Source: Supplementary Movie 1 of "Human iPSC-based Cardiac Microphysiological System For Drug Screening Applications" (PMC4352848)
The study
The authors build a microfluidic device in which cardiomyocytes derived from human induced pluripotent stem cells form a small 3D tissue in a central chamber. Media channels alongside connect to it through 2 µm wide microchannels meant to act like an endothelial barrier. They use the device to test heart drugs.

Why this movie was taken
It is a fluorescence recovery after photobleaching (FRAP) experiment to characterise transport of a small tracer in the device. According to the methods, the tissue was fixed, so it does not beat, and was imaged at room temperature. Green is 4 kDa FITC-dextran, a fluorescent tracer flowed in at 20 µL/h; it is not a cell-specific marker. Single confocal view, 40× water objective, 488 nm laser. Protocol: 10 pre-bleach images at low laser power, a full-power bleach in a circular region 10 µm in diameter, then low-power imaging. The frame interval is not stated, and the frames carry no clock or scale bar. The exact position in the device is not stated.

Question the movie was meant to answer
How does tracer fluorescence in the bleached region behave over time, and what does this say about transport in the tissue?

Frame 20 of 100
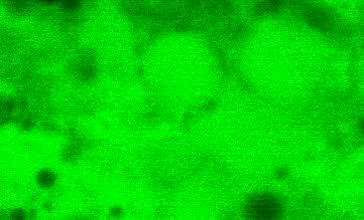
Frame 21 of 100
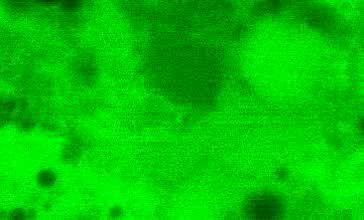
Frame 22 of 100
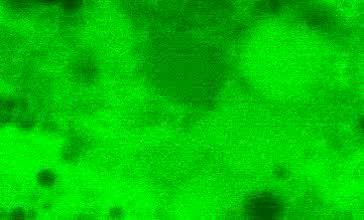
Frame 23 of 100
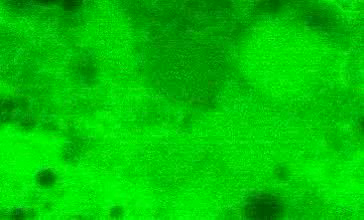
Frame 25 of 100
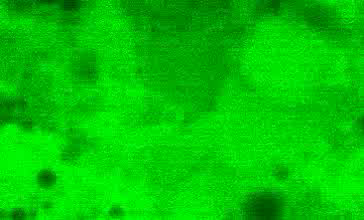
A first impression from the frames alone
The bleached body refills evenly behind a border that stays sharp, so this FRAP probably measures compartment exchange rather than free tissue diffusion. Frames: the loss at frame 21 fills the whole rounded domain, follows its outline and fades evenly. No rim closes inward and the edge does not visibly broaden. Knowledge: free diffusion in a uniform gel blurs a bleach edge as it recovers. Inference: 4 kDa dextran mixes quickly inside and crosses the border slowly, as through a leaky nuclear envelope or cell membrane after fixation. A disc-diffusion fit would then mix border permeability with tissue diffusivity, which matters for the device's transport reading. Out-of-focus supply and in-place fluorescein recovery are rivals.

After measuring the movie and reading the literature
Bleached spot refills through a leaky border
In one movie of a fixed heart-tissue chip, the single rounded, nucleus-sized body that was bleached refilled evenly behind an edge that did not blur, and the one unbleached body beside it darkened late, so this refill time mostly reflects slow leakage across a border around each body.

Limits first: one bleach, one bleached body and one unbleached neighbour, in one movie. There is no small-spot bleach, z-stack or stain, so what the bodies are, and what forms their border, is untested.

The first reader saw the bleached rounded body refill evenly behind a sharp border. The pixels confirm it. Its edge is about 4 px wide just after the bleach and 3-4 px thirty frames later, near the 3.1 px blur of a static dark inclusion. The same bleach spread by simulated free diffusion widened to 8-21 px within seven frames; the real edge measured 4.65. The centre lagged the rim by only 4-6% of the inside-outside difference.

Could slow movement inside the body, with no border, do this? A simulation fed by the measured surroundings says no: at the diffusivity that best fits the curve the centre should lag by 39% in frames 23-27, against 5% measured. Fast mixing plus a resisting border gives 4.5-6%.

The neighbour adds an independent sign. At frame 21 open tissue has already dimmed by about 5%, and by 11% close to the bleach, but the unbleached neighbour is spared (0.991). It then falls to 0.960 while open tissue recovers. All 11 of 11 patches inside it fall late, against 2 of 70 elsewhere at matched distance. Recovery of dye in place would not do this.

Some measurements go against a pure border account. A single border rate misses the averaged curve by 0.027-0.030, no better than the no-border model (0.026), and the fitted rate declines with time. Refilling along the optical axis or a second pool probably contributes. The bleach circle nearly equals the body, so the outline alone proves little.

Exchange is roughly 0.15 per second if frames are 0.5 s apart, as Figure 1d implies. Published rates for 10 kDa dextran across HeLa nuclear envelopes are 0.02-0.05 per second, so a nuclear envelope is plausible for 4 kDa.

The paper plots this recovery, shows this field in the insets, and reports a 2.5 s characteristic diffusion time, without mentioning a bounded body. A disc-diffusion formula fits the averaged curve well (tau 3.3 s), so the curve alone would not have revealed the problem. This does not challenge the claim that transport is non-convective; it says this recording is a poor measure of tissue diffusivity.

That bleaching a nucleus measures envelope exchange is established. What is left is a well-supported instance, with an unbleached internal control. Bleaching a small spot inside one body, a whole body and open tissue, with DNA and membrane stains, would settle it.

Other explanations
Uniform free diffusion (about 2%): predicts clear broadening; simulated controls show it would be detected; absent. For it: the disc-diffusion formula fits the averaged curve as well as two exponentials (rms 0.0033 and 0.0039, tau 3.3 s), so the curve alone cannot decide.
Slow diffusion inside, no border (about 2%): now tested. Core-rim lag in frames 28-37 should be 17-51% of the gap for D of 2-20; measured 4%. For it: it fits the averaged curve no worse than the border model.
In-place dye recovery as main cause (about 4%): sharp edge and even filling fit; a late fall in an unbleached body does not (11/11 patches). A partial contribution is not excluded.
Supply from other focal planes as main cause (about 5%): also gives even filling; it does not by itself explain the spared neighbour or the fixed edge. Untestable without a z-stack; a partial contribution is likely.
Compression, drift or saturation holding the edge (about 2%): differences jump every 12 frames, suggesting refreshed key frames, and the edge persists across them.

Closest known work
Nearest: PMC5388937 (opened): review; FRAP of a nucleus measures exchange between two compartments across a permeable membrane, and GFP crossing the envelope is about 100-fold slower than free diffusion. Same principle; live cells and proteins. What is left as new: this instance in a fixed chip tissue, its bearing on one published 2.5 s value, and the unbleached neighbour's late fall as an internal control.
PMC11020410 (opened): dextran crossing permeabilised HeLa nuclei, first order, 10 kDa 0.023 (in) and 0.045 /s (out); 4 kDa near 0.15 /s here is plausible. No bleaching, no fixation.
PMC4936743 (opened): vary bleach size to separate Brownian motion from confinement; lipid membranes.
PMC6839651 (opened): 70 kDa dextran and the nuclear barrier; influx, not FRAP.
PMC11455965 and PMC5910415 (abstracts only): nuclear FRAP of CapG; FRAP analysis limited by simplified geometry.
No re-analysis of this device's FRAP found in one search.

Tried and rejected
Outline following: bleach and domain edge radii do not correlate over all angles (r = 0.05), because the domain edge is ill defined at lower left and the bleach is nearly circular; not used as evidence.
Whole-field simulation of four models: border model only slightly best (rms 0.0248 versus 0.0291-0.0294), all about three times the noise, and the optimiser was stopped early; weak.
Interior simulation: core-rim lag decides for a border, but the averaged curve does not (border 0.027-0.030, no border 0.026).
Equal rates in both bodies did not survive changing the exterior (0.085-0.30 per frame for the neighbour); dropped.
Single-exponential recovery: rms 0.009 versus 0.004 for two exponentials, and fitted rate falls with window length, 0.10 to 0.07 per frame, so one first-order step is not the full story.
Two of 70 patches away from the neighbour also fell by more than 0.015; unexplained, possibly other enclosed regions or noise.

